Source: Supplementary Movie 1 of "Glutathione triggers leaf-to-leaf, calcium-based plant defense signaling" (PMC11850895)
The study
The authors wound one leaf of an Arabidopsis plant, or apply small molecules to its cut edge, and follow calcium and defence responses in other, undamaged leaves, in normal plants and mutants.

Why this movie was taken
It shows a pad2-1 mutant plant carrying the calcium sensor GCaMP3; a companion movie shows GCaMP3 without the mutation. PAD2 encodes gamma-glutamylcysteine synthetase, an enzyme of glutathione synthesis, and the mutant is glutathione-deficient. Leaf 1 is cut with scissors (0 s in the matching figure), and the view is of leaf 6 (label L6), an unwounded leaf; leaf 1 is not labelled in the frames seen. GCaMP3 is green and brighter when cytosolic calcium rises; the brightest areas appear yellow, with no colour key in the frames seen. Single panel, epifluorescence stereomicroscope, one image every 2 s according to the methods; printed clock 0 to 300 s. No scale bar seen.

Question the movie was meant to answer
Does calcium change in leaf 6 of this mutant after leaf 1 is wounded, and if so when, where and how strongly?

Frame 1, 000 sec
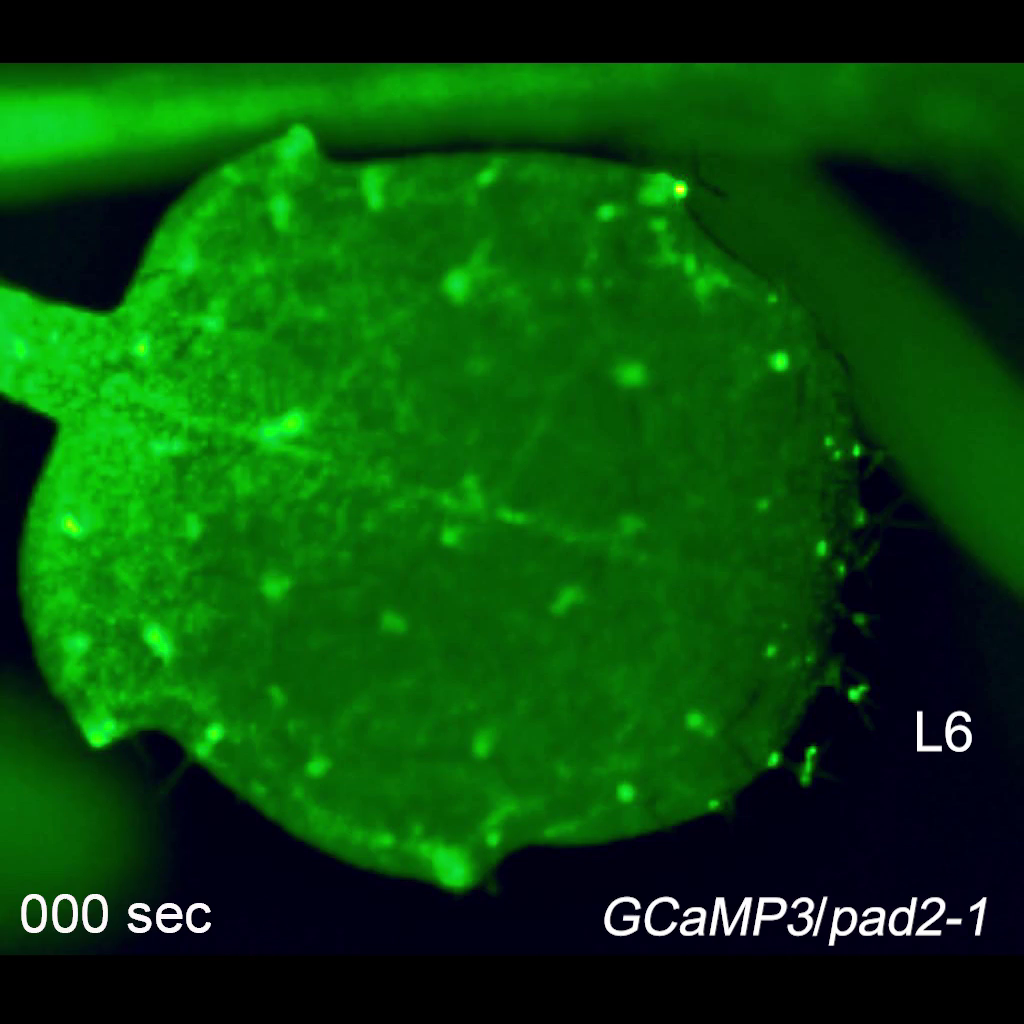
Leaf 6 of this pad2-1 plant appears to be at or near rest: GCaMP3 is dim across most of the blade, and no front of high calcium spreads along the veins. The petiole joins the blade to the rest of the rosette, and the midrib, faintly brighter than the tissue around it, continues that vascular route outward through the mesophyll and epidermis. The petiole and blade base are brighter, but one frame cannot separate higher resting calcium from more sensor or thicker, younger tissue. The small bright foci, scattered over the blade and concentrated at the marginal teeth, are probably trichome bases and hydathode regions with a high baseline signal.

In wild-type Arabidopsis, wounding releases glutamate and triggers electrical and calcium signals that need GLR3-type glutamate receptor-like channels. These travel through the vasculature within a minute or two, mainly to leaves with direct vascular connections, which leaf 6 typically has with leaf 1, and they promote jasmonate defences. Cutting leaf 1 now asks whether a plant short of glutathione can still deliver this signal. If glutathione helps carry or gate it, leaf 6 might respond late, weakly or not at all; a normal response would enter through the petiole and spread along the veins.

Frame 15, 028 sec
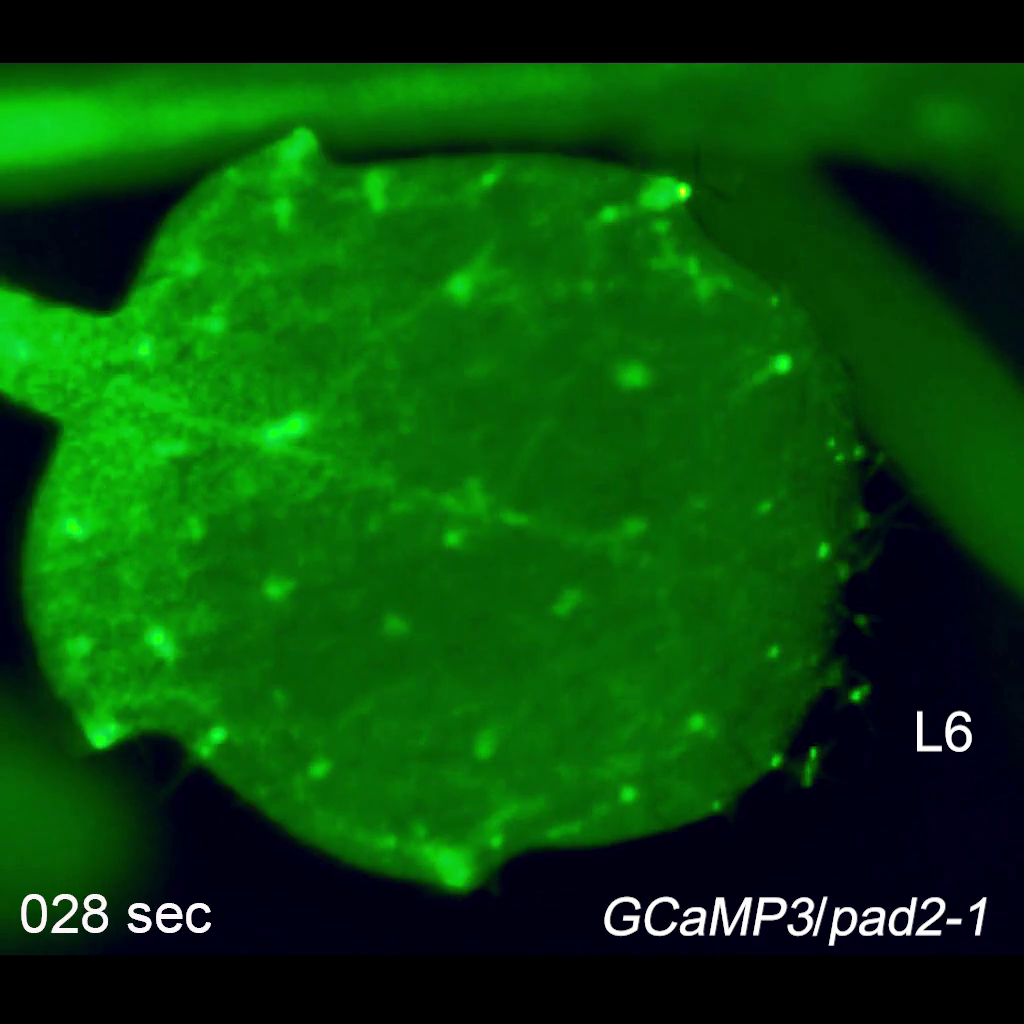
Leaf 6 holds its resting calcium pattern through these 28 s. GCaMP3 stays dim in most of the blade, the midrib and side veins do not brighten, and no rise moves out from the petiole. The petiole and blade base keep the same elevated signal they started with, so that brightness is a steady baseline and not an arriving wave. The fixed foci likewise persist without spreading.

At 28 s the whole leaf softens in focus with hardly any sideways movement, so the small dimming of fine detail and foci is not a calcium drop. A jolt passed through the rosette when leaf 1 was cut could explain this. If so, the cut falls near 28 s on this clock, and the quiet period is mostly pre-wound baseline. If the cut was at 0 s, the silence is still uninformative about pad2-1, because in wild-type plants the signal can take a minute or more to reach distant leaves.

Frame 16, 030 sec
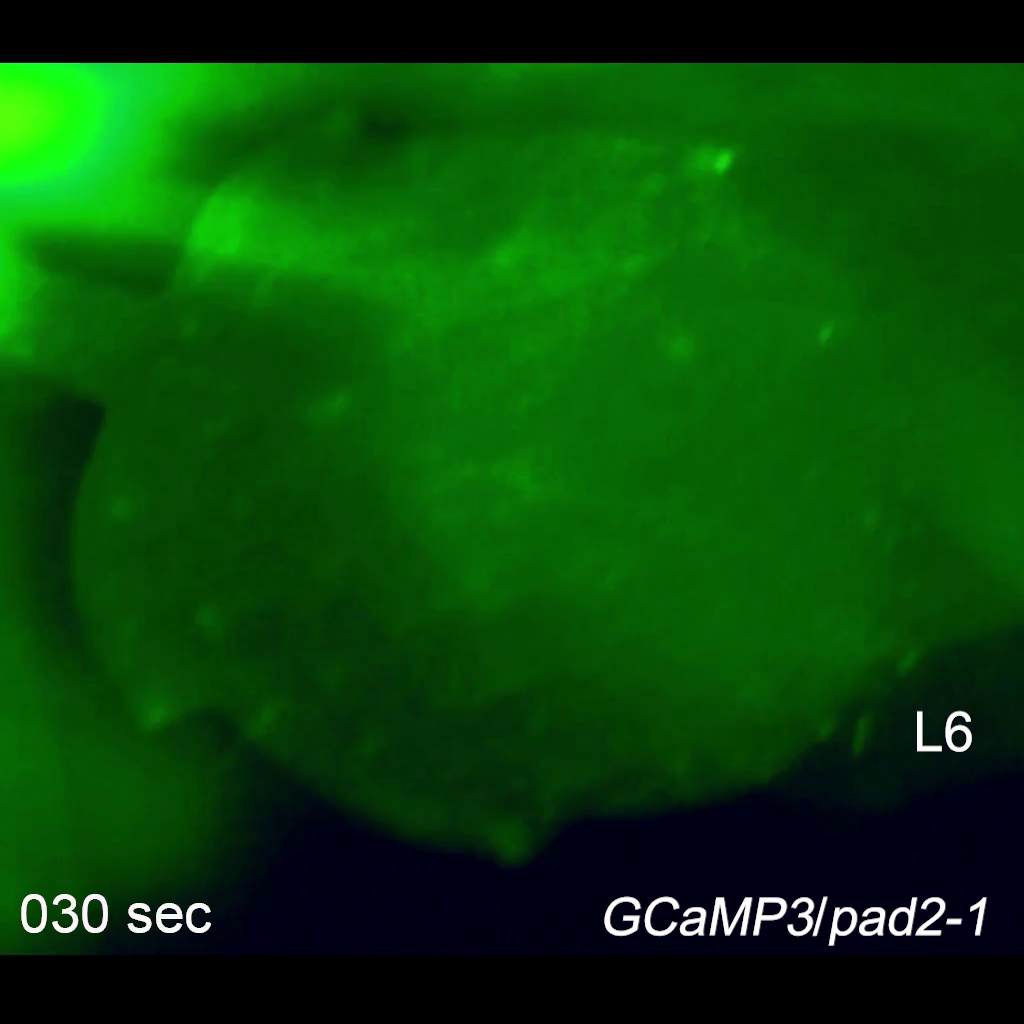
Leaf 6 is probably being pushed as leaf 1 is cut, so this interval most likely marks the wounding itself and not yet a calcium response. The tooth tips, trichome-base foci and midrib spot all shift together within 2 s, as a leaf does when it is moved bodily. The petiole and blade base lose their GCaMP3 brightness behind a straight-edged shade that ignores the veins, and a blurred glow covers the tissue beyond the petiole. Scissors or a displaced leaf blocking and scattering light would do this; calcium leaving so many cells along a straight line would not. The glow could include wounded tissue with high calcium, but this frame cannot show that.

If so, the softening at 28 s was probably first contact, and the wound signal starts around 30 s on this clock. Touch alone can raise calcium in Arabidopsis, so a brief, vein-independent rise next would not prove that pad2-1 transmits the wound signal.

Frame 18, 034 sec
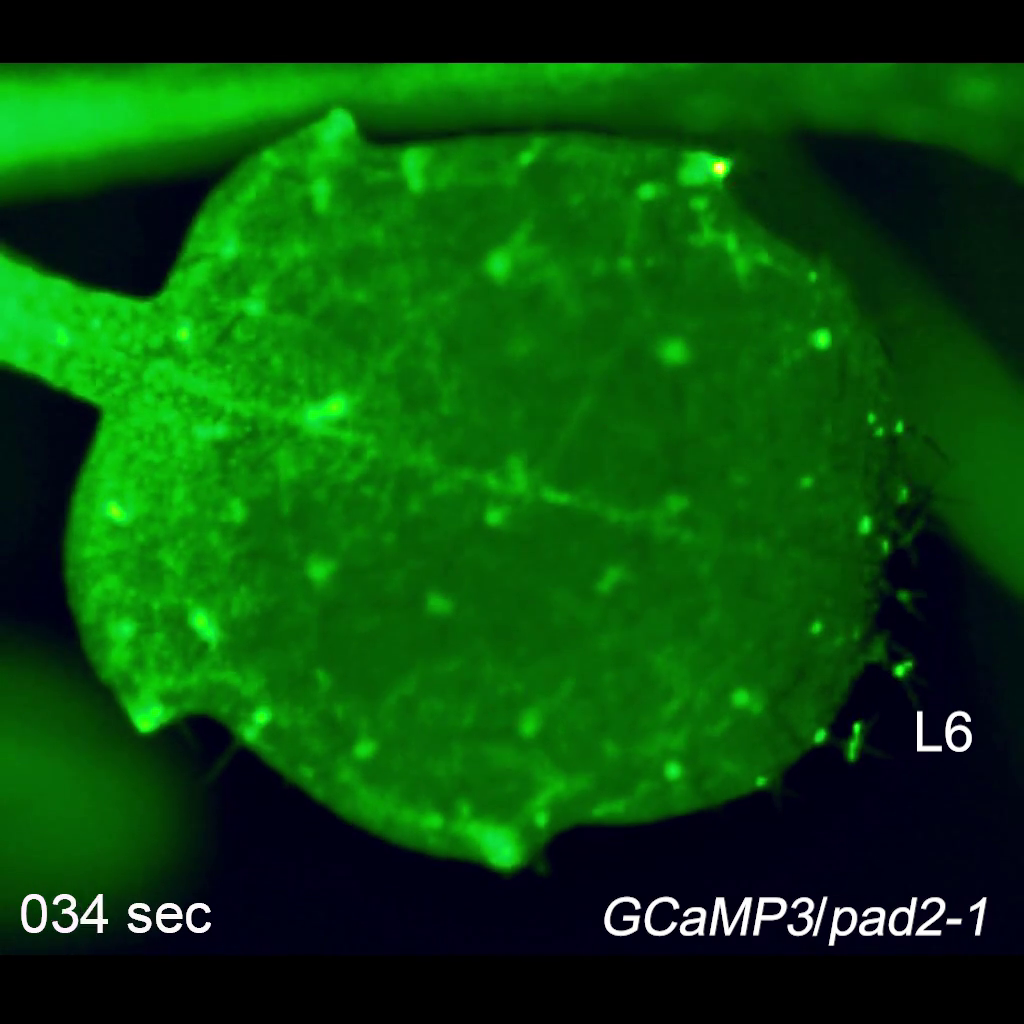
Leaf 6 comes through the disturbance with its resting calcium pattern apparently intact. Once the view clears by 34 s, the petiole and blade base are brighter than the rest of the blade, the midrib is a thin faint line, and the trichome-base and tooth foci are back. The leaf now rests about 6% of its own width from where it started, so the rosette was physically moved. GCaMP3 regains brightness across the whole base in one step, without spreading from cell to cell, so the tissue was only hidden, which supports obstruction during the cut over calcium loss. The blurred glow beyond the petiole also vanishes, so it was not a calcium rise in leaf 6.

The cut probably fell between about 28 and 34 s; two wild-type wounding recordings from the same study show the same brief obstruction after a quiet baseline. No broad touch response is evident, although a small rise could be missed. Any wound signal must still cross from leaf 1 through the rosette vasculature, so this early quiet says nothing yet about pad2-1. In earlier work, applied glutathione triggered calcium entry through GLR3.3, and glutathione fed into the xylem of one leaf depolarised a distant one (PMC10828190), so its shortage might plausibly weaken the signal.

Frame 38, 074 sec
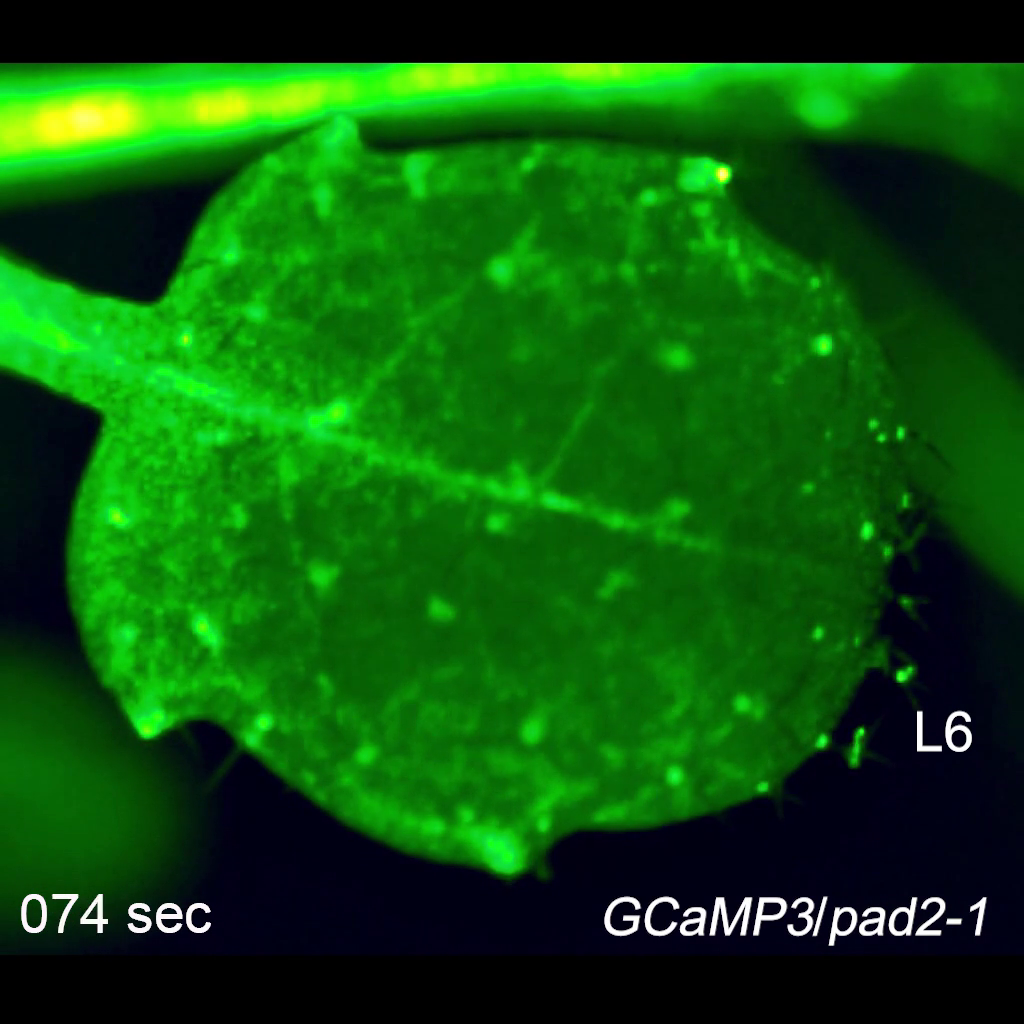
Calcium is now rising in leaf 6's vasculature, so glutathione shortage in pad2-1 has not abolished leaf-to-leaf signalling. Leaf 6 stays at rest until about 60 s. By 68 s GCaMP3 brightens in the central strand of the petiole and the base of the midrib, and by 74 s the rise follows most of the midrib and makes several side veins stand out. This vein-bound entry through the petiole fits a transmitted wound signal better than touch. It appears roughly 30–40 s after the probable cut, much as in two wild-type recordings from the same study (about 30–45 s), so arrival is not obviously delayed.

The neighbouring elongated organ responds earlier, from about 44–46 s, first alongside the blade base and then, from about 50 s, strongly toward the rosette. It could be the petiole of leaf 1 carrying the signal inward, but it is unlabelled.

In wild type, GLR3.3 in phloem and GLR3.6 in xylem contact cells support such signals; here the responding cells cannot be resolved. The tissue between veins stays near baseline, so either spread has only begun or it is weak in pad2-1.

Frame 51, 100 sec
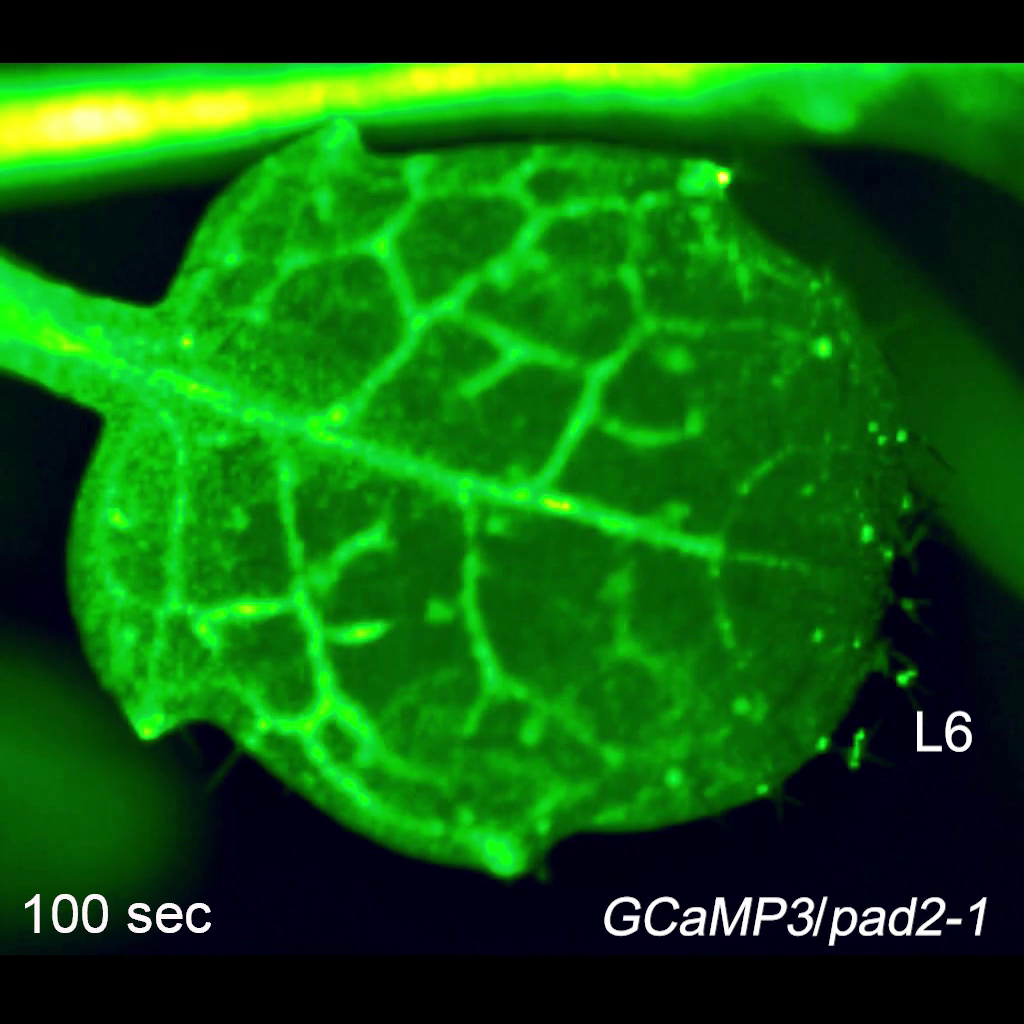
The calcium signal in leaf 6 has moved from the main conduits into the fine vein network, so pad2-1 transmits the wound signal well beyond the leaf base. It does so in two phases. From 74 to about 88 s, GCaMP3 rises only gradually along the midrib and already responding side veins. From about 90 s the first side veins on both sides of the midrib brighten sharply, and within the next 8–10 s the rise fills branches, loops and blind-ending veinlets. Branches of the basal side vein on one half lead at 94–96 s; those on the other half follow by 98–100 s, while veins near the tip remain faint.

The sudden second phase, some 60–70 s after the probable cut, may mean a depolarisation or mobile elicitor has crossed the threshold for GLR-dependent calcium entry. The vein traces also broaden, so bundle-sheath or vascular parenchyma cells may be joining, although brighter, scattered signal could look similar. Mesophyll and epidermis within the areoles stay near baseline. Spread had therefore only begun at 74 s, but outward passage from the veins is not yet evident.

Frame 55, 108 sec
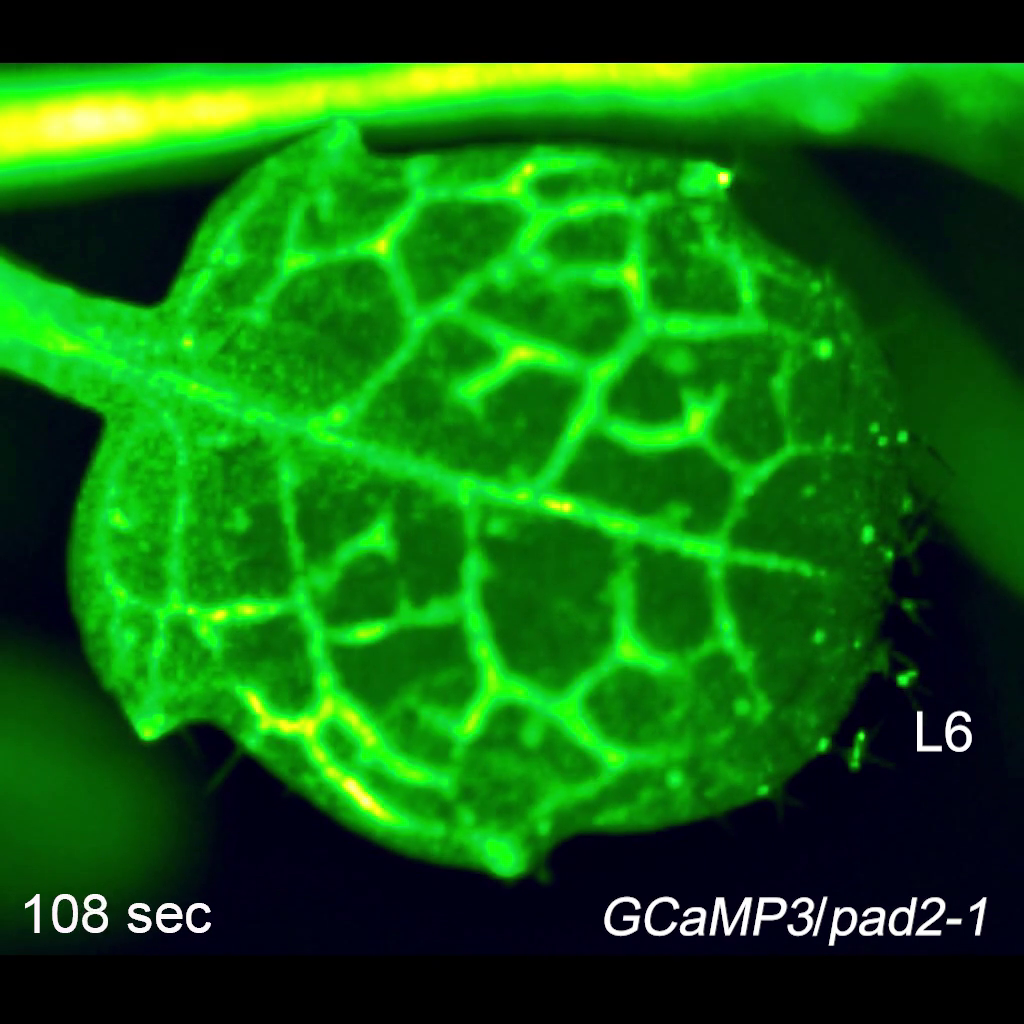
Calcium is now rising through the minor-vein network toward the tip of leaf 6, so pad2-1 still delivers the wound signal to most of the blade. GCaMP3 goes on brightening quickly from 100 to 108 s. Side veins join into loops, the distal midrib lights up by 108 s, and the last apical loops are only beginning to respond. Veins next to the midrib reach half their final rise at about 95–104 s and those near the tip and distal margin at about 108–115 s, so the sweep runs outward and tipward. Some stretches that I called blind-ending veinlets at 100 s were partly activated cross-veins, which now connect.

The petiole strand and proximal midrib sag slightly, while fine veins and junctions keep rising, most strongly near the basal margin. Calcium itself is therefore unlikely to be simply diffusing outward and becoming diluted. A depolarisation or xylem-borne elicitor probably triggers fresh calcium entry or release locally. Some segments brightened before their links did, which fits this, although deep or dim links could be missed.

The areoles remain near baseline, so the response is still largely vascular. By now two wild-type leaves from the same study have a much brighter vein network, although their display is not calibrated against this one.

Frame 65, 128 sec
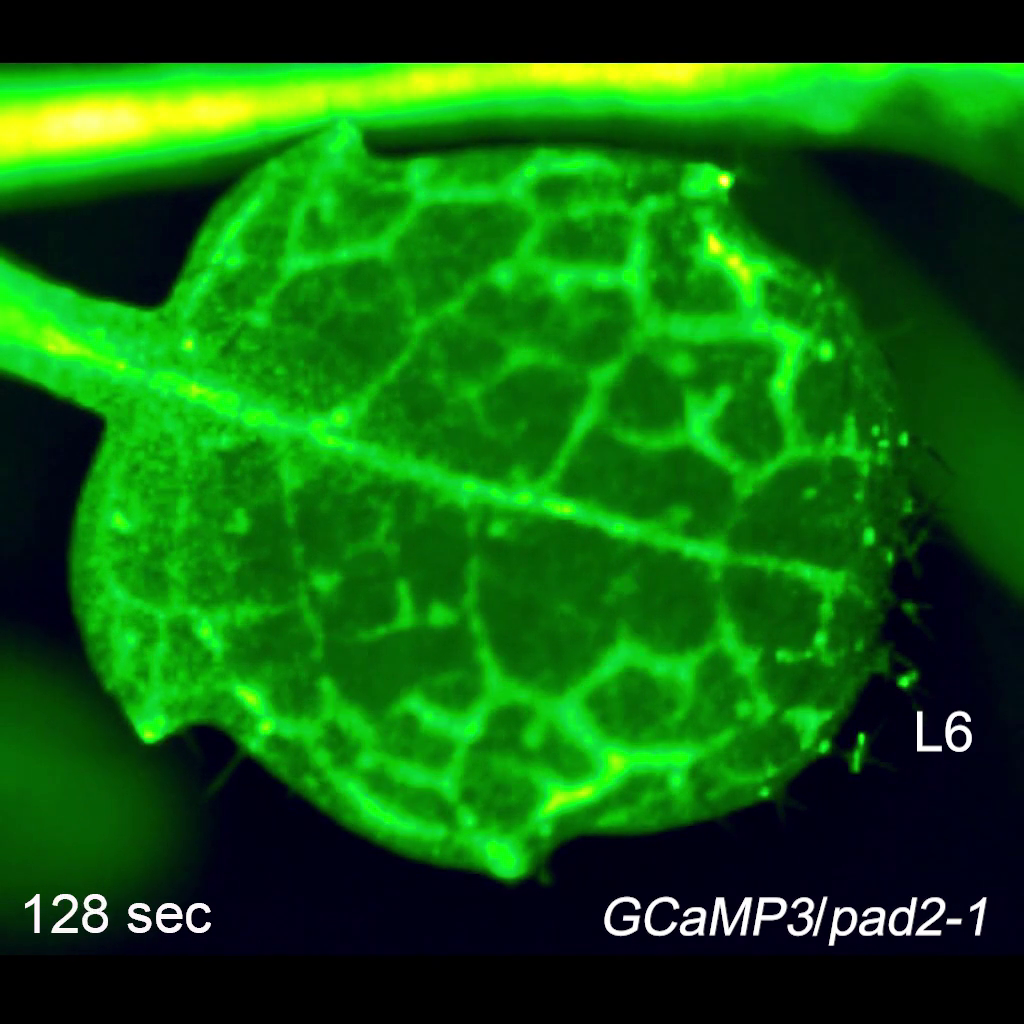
The wound signal completes its outward sweep through leaf 6's veins, and calcium is now being cleared behind it. GCaMP3 still rises in distal and marginal veins until about 118–122 s, when the last apical branches beyond the midrib tip peak, roughly 90 s after the probable cut. Meanwhile, basal and inner side veins already dim from about 108–112 s. By 128 s they are thin and faint, while outer loops, having peaked later, stay brighter. Recovery in the side veins and loops thus broadly follows the order of activation, as expected if each stretch fires a transient lasting tens of seconds and then restores its calcium, probably through Ca²⁺-ATPases and vacuolar exchangers.

The petiole strand and proximal midrib do the opposite: after sagging since about 96 s, they climb again from about 114 s while the side veins fall. Input through the petiole therefore probably continues, or a second group of cells in the strand is firing late. The areoles never rise clearly, so the decline in veins is not matched by visible spread into mesophyll. The pad2-1 mutant therefore supports both a vascular calcium rise and recovery, but with only about a quarter of the blade more than 1.5 times its resting brightness at the peak; in two wild-type leaves from the same study it was about three quarters or more.

